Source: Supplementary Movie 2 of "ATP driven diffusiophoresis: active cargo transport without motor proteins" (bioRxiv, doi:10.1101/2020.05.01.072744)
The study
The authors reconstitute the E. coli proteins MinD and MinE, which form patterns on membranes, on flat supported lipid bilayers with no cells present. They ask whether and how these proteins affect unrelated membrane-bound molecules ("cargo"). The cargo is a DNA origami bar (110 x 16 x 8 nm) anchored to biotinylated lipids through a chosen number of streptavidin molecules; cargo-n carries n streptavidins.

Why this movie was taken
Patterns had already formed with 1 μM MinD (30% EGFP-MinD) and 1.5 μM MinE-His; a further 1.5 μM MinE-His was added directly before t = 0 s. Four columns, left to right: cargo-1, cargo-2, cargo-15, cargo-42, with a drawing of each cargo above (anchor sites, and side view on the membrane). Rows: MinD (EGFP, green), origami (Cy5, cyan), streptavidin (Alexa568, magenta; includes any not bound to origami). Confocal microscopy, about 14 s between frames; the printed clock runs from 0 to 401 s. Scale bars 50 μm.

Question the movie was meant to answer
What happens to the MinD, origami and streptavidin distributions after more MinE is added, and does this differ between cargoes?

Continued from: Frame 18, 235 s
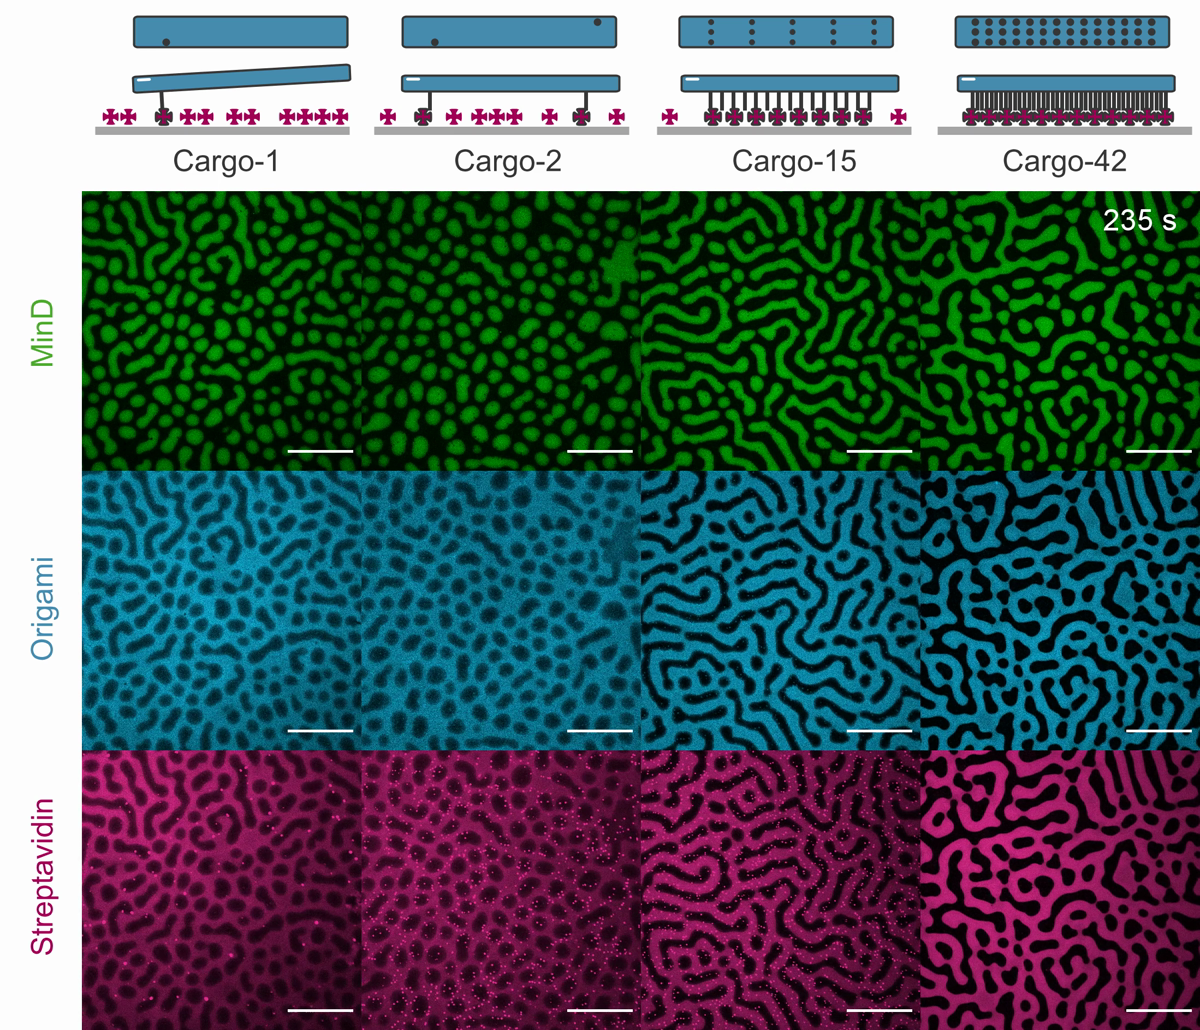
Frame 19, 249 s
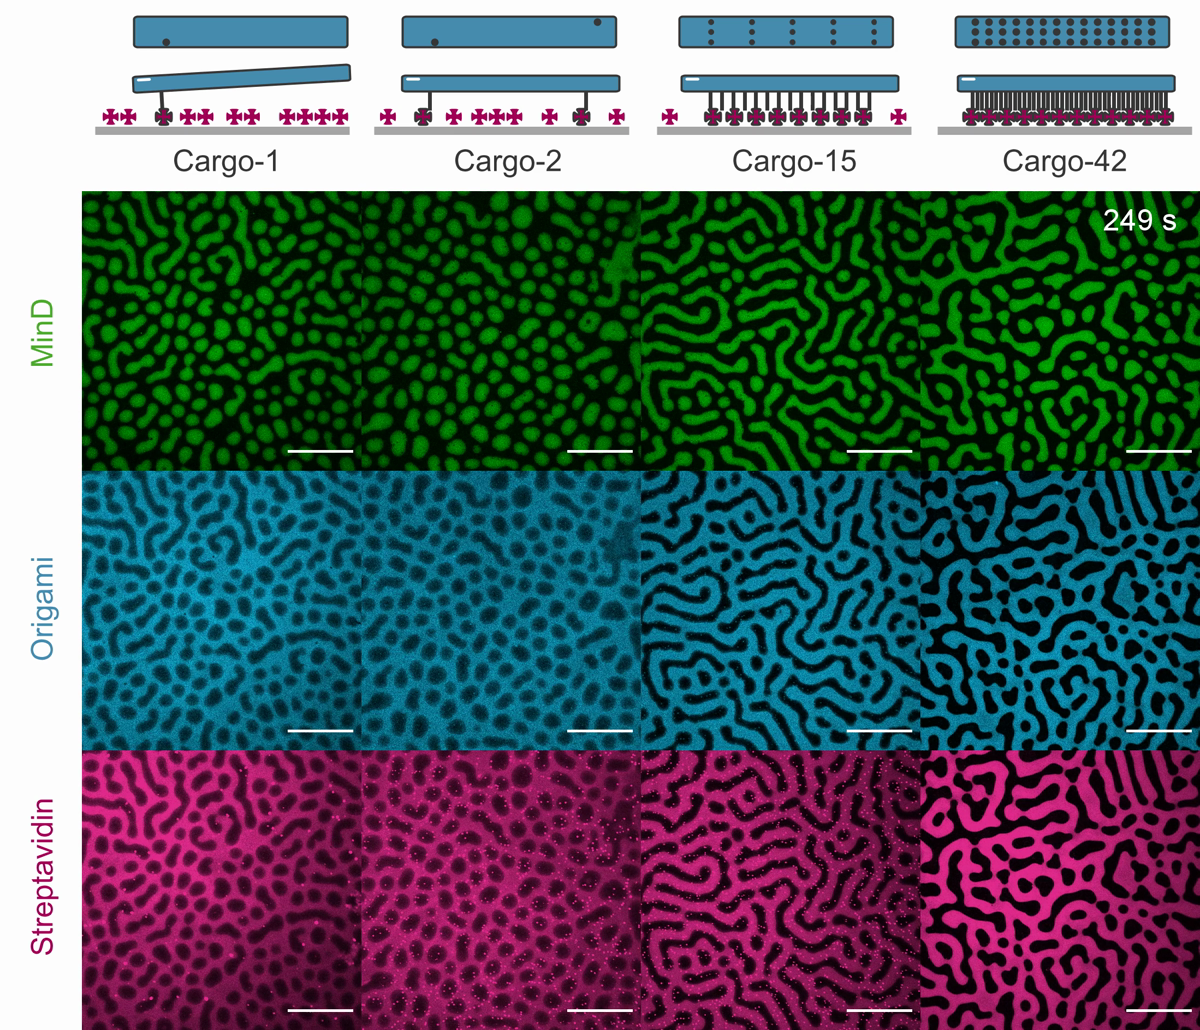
Most of the Min pattern holds while the returned cargo-2 patch begins to lose MinD. On cargo-1 and cargo-2, nearly all other MinD worms and spots keep their positions and outlines, and the cargo-15 and cargo-42 domains also persist, so MinE-driven release and MinD rebinding nearly cancel along those borders over 14 s. The broad patch is less densely covered than at 235 s, with its margin pulling back, while origami beneath it keeps falling, to roughly two thirds of the level in open membrane. Cargo is thus still moving out as MinD starts to leave. Next to the patch, a large MinD spot opens a small MinD-free centre, suggesting that MinE can also outpace rebinding inside a domain that has grown too broad.

Origami stays shallowly excluded from MinD on cargo-1 and cargo-2 but almost absent under MinD on cargo-42. That the contrast survives while the patterns stand still supports a real effect of anchor number rather than slower catching up.

Cargo-1 streptavidin regains much of its earlier loss within 14 s, and it brightens in the other columns too, without matching origami changes. This argues further against unbinding. Cargo-2's puncta stand out less simply as the diffuse signal around them rises.

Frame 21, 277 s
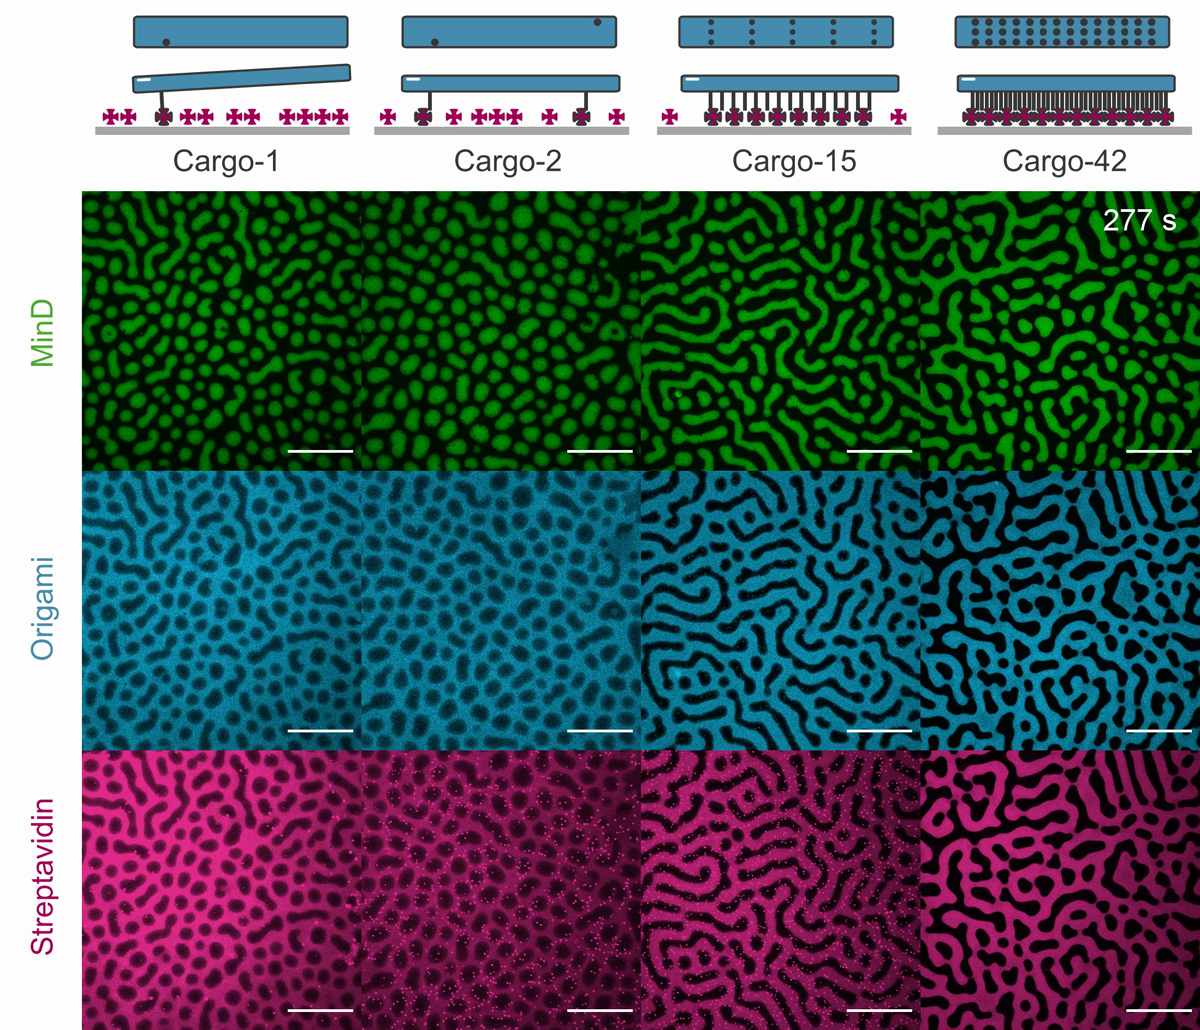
MinE is now clearing the broad MinD patch that had returned on cargo-2. By 263 s the patch has broken open, and by 277 s it is mostly MinD-free membrane with a few remnants and a hook-shaped band below. As it empties, MinD fills a neighbouring area at the field's edge that had been empty at 235 s. The two sites therefore trade places, which suggests a local oscillation: dense MinD recruits MinE and is released, and MinD can then rebind next door. Origami has regained only about a third of its deficit in the former patch, while it is falling where MinD has newly arrived, so exclusion is reversible but cargo lags behind MinD.

Two large MinD spots beside the patch hollow out; one opens into a broken arc. Cargo-1 also has a hollowing spot, while a few worms shorten or split, including the hooked one in the upper middle of the field. Cargo-15 loses a few more links between bands, and cargo-42 keeps its layout and sharper exclusion.

Streptavidin dims and then brightens on cargo-1, while cargo-2 and cargo-42 end dimmer. Origami shows no matching changes, so these swings still look optical.

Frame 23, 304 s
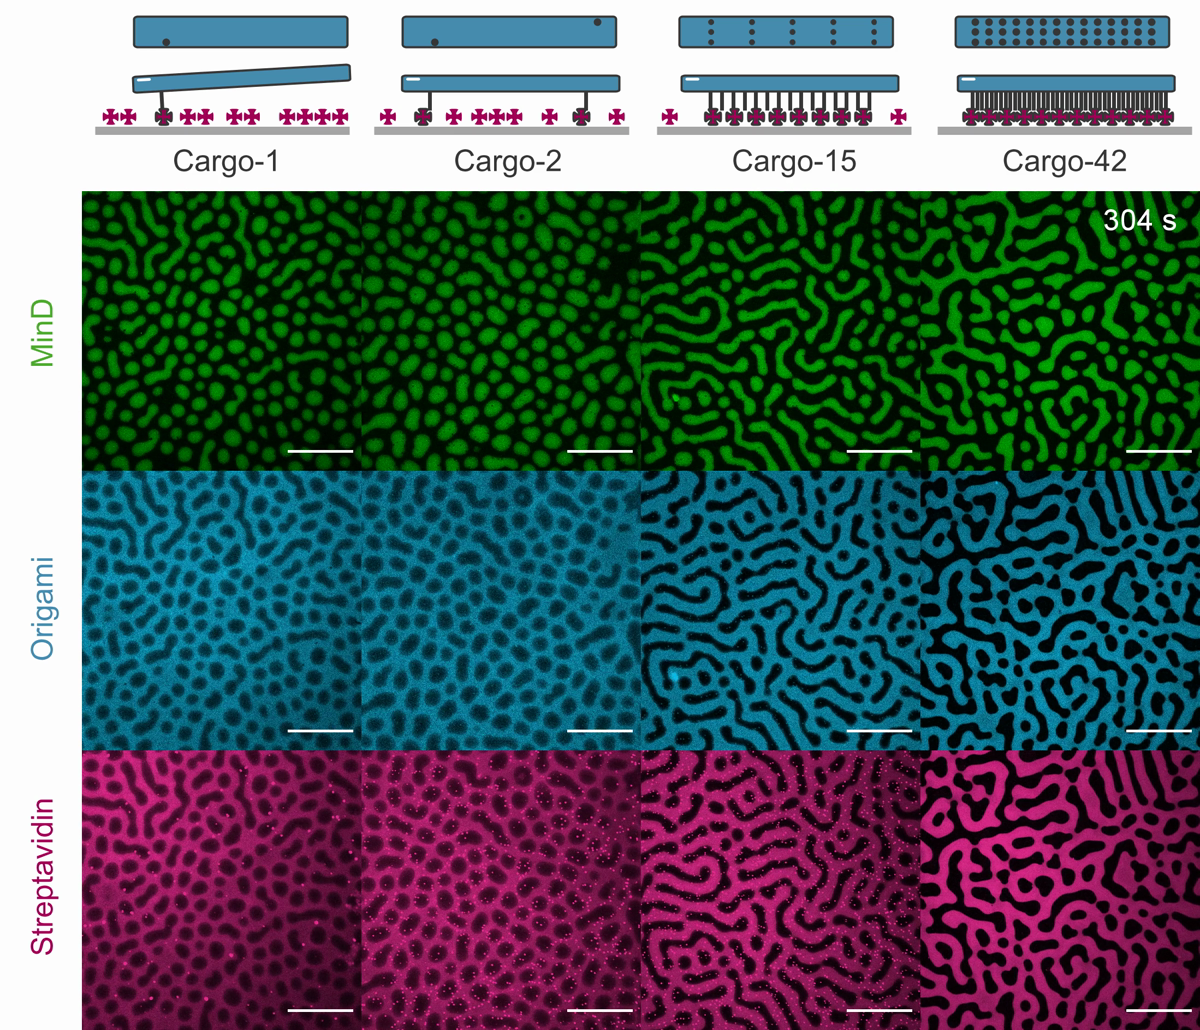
MinE keeps trimming MinD domains that do not fit the local spacing. On cargo-2 the former patch stays an almost MinD-free gap at the field's edge: most remnants shrink or vanish and the hooked band below shortens, while the neighbouring edge area holds dense MinD. Origami in the gap is still brightening at 304 s, long after MinD left, and is still falling under the newly filled neighbour, so cargo lags in both directions.

A large MinD spot near the top of the cargo-2 field opens a small MinD-free centre by 291 s, clearer by 304 s, with a faint matching island of origami inside. On cargo-1 a hollow spot goes further, collapsing into two fragments by 304 s. Such spots have probably grown beyond the size the reaction supports, so MinE-driven release outpaces MinD rebinding in the middle. Origami could reach these centres by diffusing beneath the MinD ring, which would fit the weak exclusion of cargo-1 and cargo-2.

Most other cargo-1 and cargo-2 domains stay in place. Cargo-15's bands still split occasionally, and cargo-42 persists unchanged, both with sharper exclusion. Cargo-1 streptavidin fades while cargo-42 streptavidin brightens, without comparable origami changes, so these swings still look optical.

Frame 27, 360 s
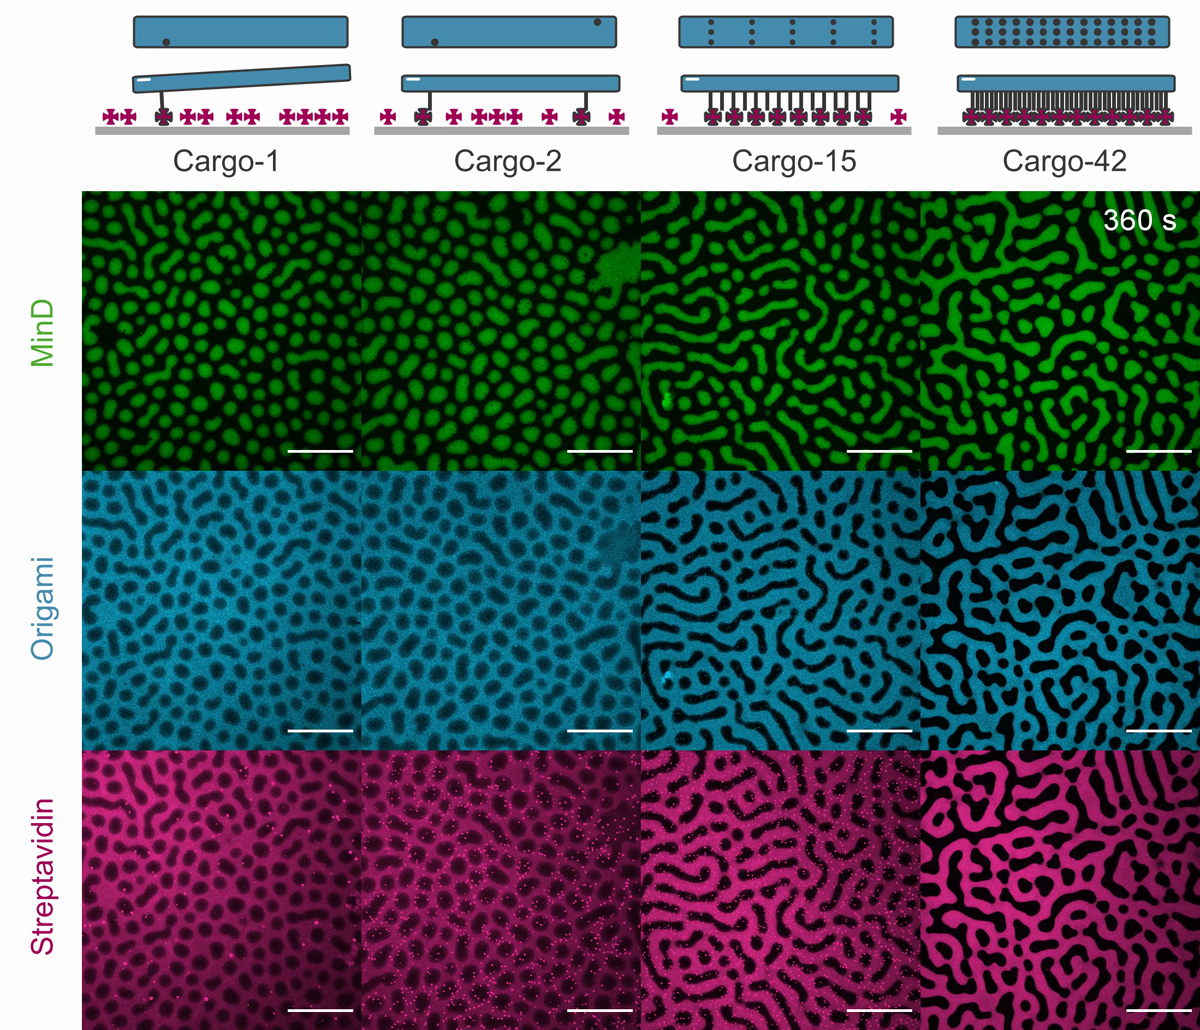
MinD is returning to the same cargo-2 gap that it filled and left before, so this site is oscillating rather than settling. The gap is still empty at 304 s, gains faint MinD at the field's edge by 318 s, becomes a broad patch by 332 s and is full and ragged by 346 to 360 s. Over the same time the neighbouring edge area loses its MinD, again in opposite phase. The two fillings peak about 140 s apart. The abrupt filling fits cooperative recruitment of MinD by bound MinD, probably once local MinE had run low. Because the patch recurs in one place, a local membrane feature that favours binding remains possible.

Cargo-2 origami falls under the patch only after MinD arrives, mostly from 332 to 360 s, while it recovers in the emptied neighbour. MinD again leads in both directions. Streptavidin is already dim there, so its response is uncertain.

The hollow MinD spot near the top of cargo-2 breaks into a broken ring at 318 s and then a shrinking sliver, while origami fills its centre. Another spot beside the patch hollows by 360 s. Cargo-1 worms keep shortening into spots. Cargo-15's bands keep splitting, from about 96 to 114 domains, and cargo-42 keeps its layout.

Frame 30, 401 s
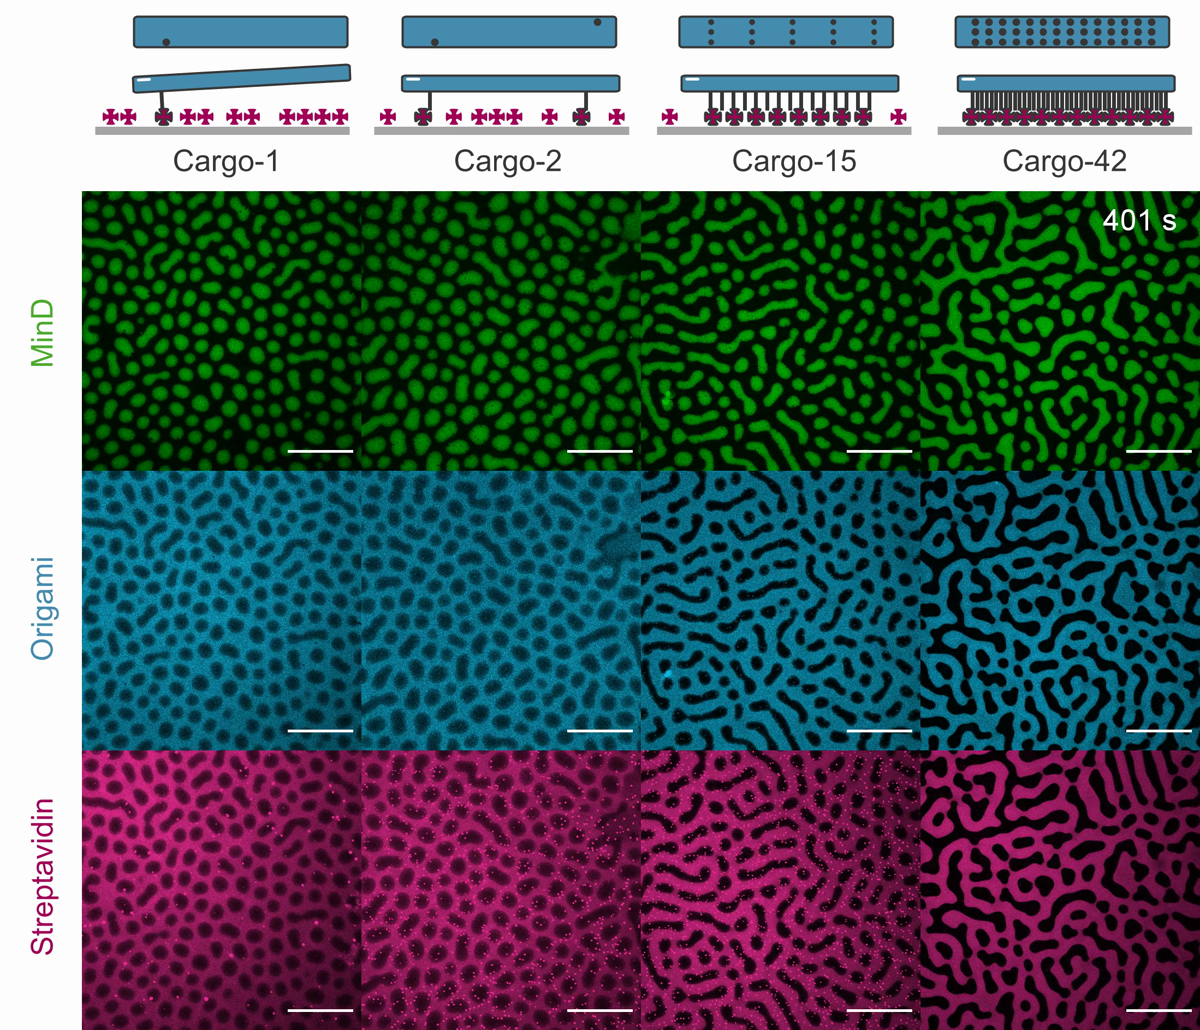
MinE has again caught up with the MinD patch at the edge of the cargo-2 field, completing a second cycle of filling and clearing at this site. The patch persists at 374 s, opens from its edge-side interior by 388 s and is largely cleared by 401 s, leaving a thin curved rim. MinD is meanwhile refilling the neighbouring edge area, as it did when the first patch emptied. Dense MinD probably recruits enough MinE for release to outpace rebinding, then the balance swings back. Origami in the cleared site is still dim at 401 s although most MinD has gone; across both cycles its changes trail MinD's by about 30 s, the clearest sign that cargo lags.

MinE also keeps cutting cargo-15's MinD bands into shorter worms and spots, about 133 domains by the end, a slow change that has run through the whole movie. Cargo-1 barely changes, and cargo-42 stays connected, with the sharpest exclusion. All four cargoes therefore follow MinD's rearrangement, and exclusion strengthens with anchor number; the different MinD layouts could reflect cargo feedback or differences between membranes. Cargo-42 streptavidin flares at 374 s and then dims without matching origami changes, again probably an optical effect.

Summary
MinD binds the membrane cooperatively, and MinE, recruited by bound MinD, releases it by triggering ATP hydrolysis (known from other work, PMC6922632). Continuous turnover thus sustains MinD-rich domains, from which lipid-anchored cargo is displaced. At 0 s, cargo-1 and cargo-2 lay in lines and spots within a MinD carpet, while cargo-15 and cargo-42 formed labyrinths. After MinE addition, MinD domains shrank and cargo spread into the freed membrane. Cargo-42's MinD bands broke into islands mostly within 13 s, regained a little area, then barely changed. Cargo-2 lagged, then its carpet fell apart at about 69-97 s, leaving MinD islands in a continuous cargo background. Cargo-1 moved through worms to mostly spots by 401 s. Cargo-15 fragmented steadily, from one connected MinD network to about 50 bands by 124 s and about 130 worms and spots by 401 s. At one edge site on cargo-2, MinD did not settle: it cleared by about 138 s, refilled at 194-221 s, cleared by 277 s, refilled at 332-360 s and cleared again by 401 s, in opposite phase to an adjacent area.

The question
More MinE shrinks MinD domains, and origami and streptavidin follow into the vacated membrane, keeping a pattern complementary to MinD. This is clear from 0, 124 and 401 s. MinD area falls by about half on cargo-1, cargo-15 and, by 152 s, cargo-2, but by less than a tenth on cargo-42. Exclusion strengthens with anchor number: cargo-1 and cargo-2 remain visible under MinD, whereas cargo-42 is nearly absent there throughout. Cargo-15 shows the largest change in exclusion, its origami signal under MinD falling from about 0.40 to 0.13 of that outside. Cargo-1 and cargo-2 rearrange most, cargo-42 least. The movie answers the redistribution part clearly and the cargo comparison partly. The columns are single fields with different starting patterns and possibly uneven MinE mixing, and there is no buffer-addition control. In the authors' movie of pattern formation without added MinE, cargo-2 and cargo-15 stay as a few connected MinD domains from 1013 to 1370 s, which supports MinE as the cause here. Streptavidin position is informative, but its brightness swings are probably optical.

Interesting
First, MinD leads and cargo lags, by about 30 s at the oscillating cargo-2 site. Refilling of vacated membrane also seems slower with more anchors: after early MinD loss, cargo-1 and cargo-2 catch up within a few tens of seconds, cargo-15 takes about 100 s, and one cargo-42 patch is still dim at 166 s. I am fairly confident of the lag, less so of its scaling, which rests on few patches. Faster imaging with FRAP of each cargo would test whether it follows diffusion.

Second, MinD at one site on cargo-2 fills and empties twice, about 140 s apart, while its neighbour alternates, and large spots on cargo-1 and cargo-2 hollow out before collapsing. Extra MinE may push broad MinD areas towards oscillation. With a MinD mutant of higher membrane affinity, standing waves became stationary when MinE-His was lowered (PMC8155659). The events are clear; the mechanism is a guess, and a local membrane feature could contribute. A longer movie at several MinE levels, with labelled MinE, would test it.

Third, cargo-42's layout stays nearly fixed from 124 to 401 s while cargo-15 still fragments. Dense, many-anchored cargo could hold MinD domain borders in place, but a different starting pattern could also explain it. My confidence is low. Varying cargo-42 density, including none, with matched MinE mixing would test this. Separately, streptavidin puncta on cargo-2 stay in place throughout, with roughly a quarter inside MinD spots at 235 s, so these are probably immobile aggregates that MinD cannot move.

